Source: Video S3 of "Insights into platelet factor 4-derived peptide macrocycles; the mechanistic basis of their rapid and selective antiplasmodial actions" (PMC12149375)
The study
The authors examine how macrocyclic peptides derived from platelet factor 4 (PDIPs), and the protein itself, act on live human red blood cells infected with the malaria parasite Plasmodium falciparum.

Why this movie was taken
It is part of the live imaging of peptide-treated infected cells. Magnet-enriched late-stage parasites expressing GFP-tagged plasmepsin II (PMII-GFP, green), a soluble protein of the parasite's digestive vacuole, were mixed with peptide and put straight under the microscope. The treatment is most likely 20 µM PDIP-1 or PDIP-3; which one is not stated for this file. Single panel: GFP over differential interference contrast (grey), which shows the red cell and the parasite inside it. An intact vacuole also holds a hemozoin crystal. Frames were taken about every 2–3 s according to the paper; no clock is printed. The scale bar is unlabelled, probably 2 µm as in the related figure.

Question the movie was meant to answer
After peptide is added, do the GFP distribution and the size, shape and membranes of the parasite and host cell change or stay the same, and when?

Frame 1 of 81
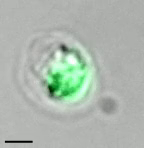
A late-stage *Plasmodium falciparum* parasite sits inside its human red cell, enclosed by its own plasma membrane and the surrounding parasitophorous vacuole membrane. It takes up host haemoglobin and delivers it to the acidic digestive vacuole (pH about 5.0–5.4, PMC10974218), where plasmepsins and other proteases degrade it and the freed haem crystallises as hemozoin. PMII-GFP reaches that vacuole through the secretory pathway and cytostomes. Because it is soluble in the lumen, it reports whether the vacuole membrane holds: an intact vacuole should keep it in a compact compartment around the crystal, while a breach should let it spread into the parasite cytosol. PDIPs are thought to enter infected cells and permeabilise this membrane, so the movie asks which barriers fail, and in what order.

PMII-GFP fills one rounded compartment about 3 µm across if the bar is 2 µm. It encloses dark patches that are probably hemozoin, and it leaves the rest of the cell and the bright structures at the narrower end almost unlabelled. This fits a large digestive vacuole that is still sealed, although its membrane cannot be seen.

The host red cell has probably already lost its haemoglobin. The space around the parasite is no darker than the medium and the outer outline is thin and faint, whereas intact host cells in the companion movies are clearly darker than the medium with a thick dark rim. The layered, smooth outline here is then probably a collapsed host membrane with the parasitophorous vacuole membrane, although optical settings could differ.

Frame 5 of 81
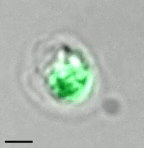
The hemozoin crystals are tumbling in a fluid compartment. Over roughly 8–12 s, dark patches within the GFP-filled region shift, split and regroup at each frame, mostly near its lower margin, with no net direction, while the bright structures at the narrower end stay fixed. In other live parasites, hemozoin moves vigorously within the digestive vacuole, and the parasite's own chemistry may drive it. These frames cannot separate such a drive from passive agitation.

Mobile crystals that share a space with PMII-GFP and do not wander outside it support a fluid, sealed vacuole lumen. The vacuole membrane itself is not resolved, so a small leak cannot be excluded. The dark spot at the opposite end holds its place relative to the parasite, so it is probably relief contrast from a fixed structure.

PMII-GFP shows no progressive spread beyond its compartment, and the parasite and the faint host outline keep their shape, so no new barrier has visibly failed.

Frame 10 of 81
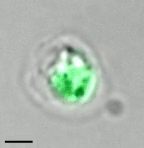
The hemozoin crystals keep tumbling, and over these roughly 10–15 s they range through most of the PMII-GFP region. One dark mass reaches the region's lower edge and lingers near there for several frames. By the latest frame that edge has cleared and a compact dark mass lies on the opposite side, though I cannot tell whether it is the same crystal.

The fluid space therefore reaches close to the parasite's surface, with no cytoplasmic layer resolved there. This fits a swollen vacuole pressed against the parasite's edge. Crystal mobility alone would not exclude a breached vacuole, but PMII-GFP stays off the rest of the parasite, which favours a sealed one.

The crystals do not displace the bright structures at the narrower end, which are probably fixed parasite content outside the vacuole. PMII-GFP keeps nearly the same extent and brightness, and the parasite and the faint host outline keep their shape, so no barrier visibly fails.

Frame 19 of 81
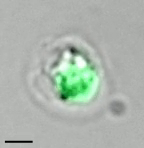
The hemozoin crystals remain mobile, and the barriers around them still hold. Over roughly 20–25 s they gather into clumps, spread into a loose mesh across the PMII-GFP region, then regroup along its lower side. This back-and-forth without net travel means the fluid has not gelled or collapsed.

A dark mass repeatedly occupies one spot at the parasite's lower margin, away from the bright narrower end, fading and returning before ending as a compact black patch. It shows little GFP, so crystals there probably lie at the rim of the GFP-filled space, where the parasite is thin. It has not crossed into the host cytoplasm, so this looks like crystals visiting a boundary rather than escaping through a tear.

The narrower end keeps its arrangement, so crystals have access to only part of the parasite. That modestly favours a bounded vacuole, though dense cytoplasm or organelles could also exclude them after a leak. PMII-GFP does not spread into the host cell, and neither parasite nor red cell visibly swells or shrinks.

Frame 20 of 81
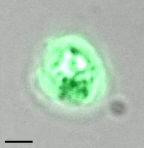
The digestive vacuole membrane gives way here, within a single interval of about 2–3 s. PMII-GFP, confined for nineteen frames to a compartment about 3 µm across, now fills a sharply edged body about 5 µm across around the fixed bright structures and stops inside the outer rim (sizes assume a 2 µm bar). Its new boundary follows contours already visible before the release, and its width matches that of whole parasites in the companion movies, so the protein probably flooded the parasite cytosol and was stopped at the parasite's surface. Slight spread beyond it cannot be excluded, because a weak glow appears outside the edge.

Diffusion can carry a soluble protein this far in seconds. The total signal rises about 2.5-fold instead of merely spreading out. Most GFPs lose fluorescence in acid (PMC6032295), so PMII-GFP probably brightens as it leaves the vacuole for near-neutral cytosol. Less shading by hemozoin could add to this.

The hemozoin crystals remain scattered over the vacuole's former area, so they have not yet followed the protein. The outer envelope is still smooth, and neither the parasite nor the outer outline visibly changes size.

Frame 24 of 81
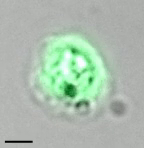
The breached digestive vacuole collapses and the membranes around the parasite break up, both in the interval right after the PMII-GFP release. The scattered hemozoin, spread over about 2 µm, becomes one clump about 0.9 µm wide that holds its place for the remaining 6–9 s, so the tumbling has stopped. Losing the fluid lumen, and perhaps the chemistry that drove the crystals, would explain this.

Beside the parasite, the smooth outer envelope becomes ragged and beaded, and a dark arc around a bright centre appears outside the GFP-filled body. The host cell looked empty of haemoglobin before this, so this is probably the leftover host membrane, the parasitophorous vacuole membrane, or both, breaking into vesicles. In *P. berghei* gametocyte egress, both membranes vesiculate when they rupture (PMC5824807). The arc is probably a larger membrane vesicle, although expelled material is possible.

PMII-GFP still fills the parasite, but its total falls by roughly a sixth and the surrounding glow weakens. Most of the protein is therefore still inside, with slow loss through the plasma membrane probable. The fixed inner structures stay sharp, which argues against a focus shift.

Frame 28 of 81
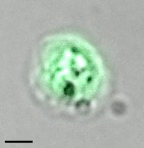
The parasite is now probably losing PMII-GFP through its own plasma membrane. Over roughly 8–12 s the total signal falls by about a quarter, steadily and throughout the body, most clearly near the rim. Gradual loss fits small pores or limited permeability rather than a wide tear. No GFP builds up outside the parasite, as expected if it escapes through already open outer membranes and is diluted in the medium.

Bleaching could contribute, but the signal now falls by about 7% per frame, compared with less than 1% per frame while most of it sat in the sealed vacuole. In a companion cell, release into the cytosol did not speed the fading, so neutral pH alone does not readily explain such a jump.

The hemozoin clump stays put and becomes slightly narrower, consistent with further collapse of the vacuole remnant. Smaller internal structures stand out more, partly because less GFP masks them, though slight rearrangement suggests the cytoplasm is settling or condensing. The parasite barely changes size, and the beaded rim and external dark arc persist, so the earlier rupture has not progressed visibly.

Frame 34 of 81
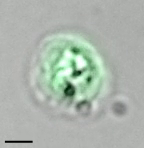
The parasite keeps losing PMII-GFP without tearing open. Over another 12–18 s the total falls by about a third, smoothly at every step, and the outer cytoplasm dims slightly sooner than the interior around the hemozoin and fixed structures. This supports a leak through a permeabilised plasma membrane, with some protein lagging behind inside crowded cytoplasm, membrane remnants or secretory compartments. The parasite is also thickest at its centre, which could exaggerate the contrast, and bleaching may add to the overall fall.

The cytoplasm also rearranges locally. A small dark spot between the bright structures grows into a bar over about 8–12 s, then keeps that shape while its neighbours stay in place. It may be an organelle or membrane settling after ion and water balance was lost. Its identity is uncertain, and a slight focus change during the same period could contribute.

The hemozoin clump stays anchored, with no sign of renewed tumbling. The parasite neither swells nor shrinks appreciably, so its leaky membrane still holds its shape, and the damaged outer rim persists without further visible breakup.

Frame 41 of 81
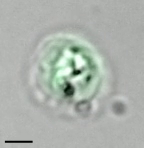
The parasite is still losing PMII-GFP, with no new rupture. Over another 14–21 s the total falls by a little under half. The outer cytoplasm has paled but still carries clear signal, slightly more than half of what it had at the start of this interval, and the region around the fixed structures and beside the hemozoin clump keeps somewhat more. That inner excess may be protein held in vacuole remnants or secretory compartments, or simply the thickest part of the cell. Uniform bleaching of a dome-shaped parasite would leave a similar pattern, so the pattern does not prove a leak; the fast fade since the breach is the better evidence.

The parasite keeps its size as it fades. If its membrane passed only ions and water, trapped protein would tend to draw water in and swell it. Pores wide enough for PMII-GFP, roughly 65 kDa, would let other proteins out too and relieve that pressure.

The internal rearrangement I described earlier has stopped: the dark bar, its neighbours and the hemozoin all hold position, as expected of an inert cell. The beaded outer rim and external arc also persist.

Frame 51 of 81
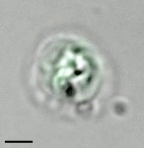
The parasite is emptying toward a residue of PMII-GFP. Over another 20–30 s the total falls by slightly more than half, almost all of it in the first 16–24 s, and then nearly levels off. The outer cytoplasm becomes only faintly brighter than the medium on all sides, fading a little less on the flank beside the bright structures, and the area around the fixed structures keeps the most. The slowing suggests that freely diffusing protein has largely gone and that the rest is bound to, or trapped among, membranes and organelles. The thicker centre could look the same, and small steps in the fall leave room for slight focus or compression effects.

The pale side away from the hemozoin now shows fine curved contours, probably internal membranes or folds unmasked as the GFP goes. The hemozoin clump keeps its size and position but looks darker, probably because less GFP overlies it. The parasite neither shrinks nor bursts, and the damaged outer rim persists, so its remaining structure holds together even as soluble content is lost.

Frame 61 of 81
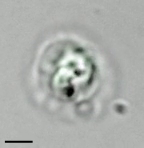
The parasite's outer cytoplasm has now lost nearly all its PMII-GFP, and the faint remainder lies around the fixed inner structures. What is left there is probably bound or trapped protein, since freely mobile protein has had time to escape.

The largest fall, about a quarter of the remaining signal, comes in one interval of about 2–3 s midway through, followed by slower fading. In that step, separate dark patches along one flank join into an arc and the dark bar shortens, making the remaining contents look like a compact body inside a paler rim. This could be condensation away from the parasite surface, but a free particle outside the cell sharpens at the same moment, so a small focus shift probably explains much of it, perhaps including some GFP loss.

The structure outside the parasite now appears as a rounded, pale ring while the hemozoin stays black, so it is unlikely to be expelled crystals and is probably a membrane vesicle. The hemozoin stays anchored, and the parasite's overall outline holds.

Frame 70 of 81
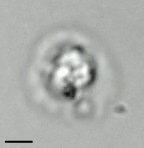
The parasite now shows no visible PMII-GFP. The already faint signal falls by nearly half through most of this interval, then the last of it around the inner structures disappears over the final 4–6 s. The free particle outside the cell sharpens and then blurs in those same steps, so a focus change dominates the sudden shift. Defocus in a widefield image would spread GFP light rather than abolish it, so leakage or bleaching may still contribute, but an optically sectioned image would simply lose it.

The parasite's interior is therefore being seen at another depth: the dark bar breaks into small spots and vanishes, leaving bright lobes. This makes my earlier idea of the bar as a settling organelle less secure, since it may have been partly optical. The hemozoin clump now looks granular, as expected of many packed crystals, but stays anchored without renewed tumbling. The rounded body outside the parasite persists through the change, fitting a vesicle. No new membrane rupture or true size change can be established.

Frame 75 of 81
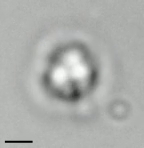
The parasite shows no new biological change that can be separated from a steady focus drift. Over roughly 10–15 s the free particle outside the cell opens from a dark spot into a widening ring, while the parasite's lobes smooth and partly merge and its dark rim appears more continuous. The parasite is therefore not demonstrably rounding up, swelling or resealing.

The ring shape of the body beside the parasite now says little, because a small solid object out of focus can look the same. It appeared right after the vacuole failed and was already round in sharper focus, so a membrane vesicle is still the likeliest identity.

The hemozoin clump blurs and its dark centre shifts slightly, but it stays at the same end of the parasite with no return to tumbling, as expected once the vacuole has collapsed. PMII-GFP does not reappear, which fits a parasite largely emptied of soluble protein, although defocus and bleaching could hide a small residue. The state of the faint outer rim can no longer be judged.

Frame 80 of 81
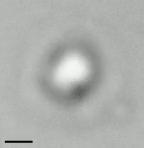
The parasite remains inert as far as this interval shows, with no further biological change. Over roughly 10–15 s its bright lobes merge into one while the free particle outside the cell fades almost to nothing, so deepening defocus, not fusion or swelling of internal structures, explains the new shape. The bright centre is largely an optical effect and says little about how much dense material the parasite keeps. The hemozoin clump blurs yet stays at the same end, without renewed tumbling, and no GFP returns.

The sequence that stands is a host cell probably already emptied of haemoglobin before imaging, then abrupt failure of the digestive vacuole, then, one interval later, collapse of the vacuole and break-up of the outer membranes, and finally gradual GFP loss, probably through the parasite's plasma membrane with some bleaching. Peptide action fits these events, but this movie alone, without an untreated cell, cannot prove it.

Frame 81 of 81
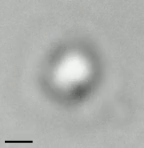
The parasite does not visibly change in this last interval of about 2–3 s. The hemozoin clump stays at the same end of the remnant with no renewed tumbling, no PMII-GFP returns, and the central bright body and its dark rim keep their size and shape apart from slight further blurring from defocus.

This stillness fits a parasite that can no longer rebuild its digestive vacuole or hold soluble protein behind its membranes, although a single short, out-of-focus step cannot itself show death.

The movie therefore ends without any sign of recovery. The vacuole's abrupt release of PMII-GFP and the collapse that followed remain the best-supported events. Break-up of the outer membranes is also visible, although which membranes is uncertain, and leakage through the parasite's plasma membrane remains probable.

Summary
A late-stage *P. falciparum* parasite digests host haemoglobin in an acidic vacuole, where freed haem crystallises as hemozoin. Soluble PMII-GFP reports whether that vacuole is sealed. Times assume 2–3 s per frame (the printed clocks of the companion movies give about 2.8 s) and count from the movie's start, not from peptide addition.

The host cell had probably already lost its haemoglobin when imaging began: its space was no darker than the medium and its rim was faint. For about the first 36–54 s (frames 1–19), the vacuole confined PMII-GFP to one compartment about 3 µm across, with hemozoin tumbling inside it. At about 38–57 s (frame 20), the vacuole membrane failed within one interval. PMII-GFP flooded a body about 5 µm across, probably the parasite cytosol, and its total signal rose about 2.5-fold. One interval later, at about 40–60 s (frame 21), the hemozoin had collapsed into a still clump about 0.9 µm wide, and the smooth outer envelope had become beaded, with a rounded body beside the parasite. PMII-GFP then halved in about 22–33 s and was no longer visible by about 140–205 s (frame 70). Leakage through the parasite's plasma membrane probably explains most of this, with bleaching and defocus contributing. The hemozoin stayed put and nothing recovered by the end (about 160–240 s).

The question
The movie answers partly. The GFP distribution clearly changes: it is confined in frames 1–19, released at frame 20, then fades and is gone by frame 70. The vacuole collapses and the outer envelope breaks up between frames 20 and 21, which is also clear. Which outer membranes break up, host, parasitophorous vacuole or both, is not resolved, and loss of host haemoglobin probably came before the movie. Loss of GFP through the parasite's plasma membrane is likely: the signal fell by about 7% per frame after release, against less than 1% before. Bleaching still cannot be excluded. The parasite shows no clear swelling or shrinkage while it is in focus. Focus creeps slowly, shifts a little at frame 56 and drifts strongly from frame 69, so the late shape changes are unreliable. Peptide identity, time of addition and an untreated control are missing, so the cause and the true delay remain open.

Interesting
1. Hemozoin stops tumbling within one frame of the GFP release. In a companion cell the crystals kept shifting after its host cell lysed, so host lysis alone does not stop them. Their motion may need a sealed, fluid lumen or vacuolar chemistry. I am confident of the timing but unsure of the cause. Faster imaging with a vacuole membrane marker, comparing slow deacidification and peroxide scavenging with rupture, would test it.

2. Total PMII-GFP signal rises about 2.5-fold on release, and a companion cell shows a similar rise of about 2.8-fold. GFP probably brightens on leaving vacuolar acid (most fluorescent proteins dim in acid, PMC6032295), although hemozoin may also shade the vacuole. My confidence is moderate, because the display is partly saturated. Raw total fluorescence, alongside a ratiometric pH sensor and a pH-insensitive protein, would separate these.

3. The order of host and vacuole failure may not be fixed. Here the host probably lysed before the vacuole failed. One companion cell also lost its host haemoglobin more than two minutes before vacuole release, while another lost its visible vacuole GFP without an evident burst before host lysis. The peptide could attack each membrane independently, and the envelope break-up one frame after vacuole failure could instead be its consequence. I am fairly sure of the companion orders, less of the host state here, and treatments may differ. Labelling the outer membranes separately, with and without protease inhibitors or osmotic protectants, across many treated and untreated cells, would test it.

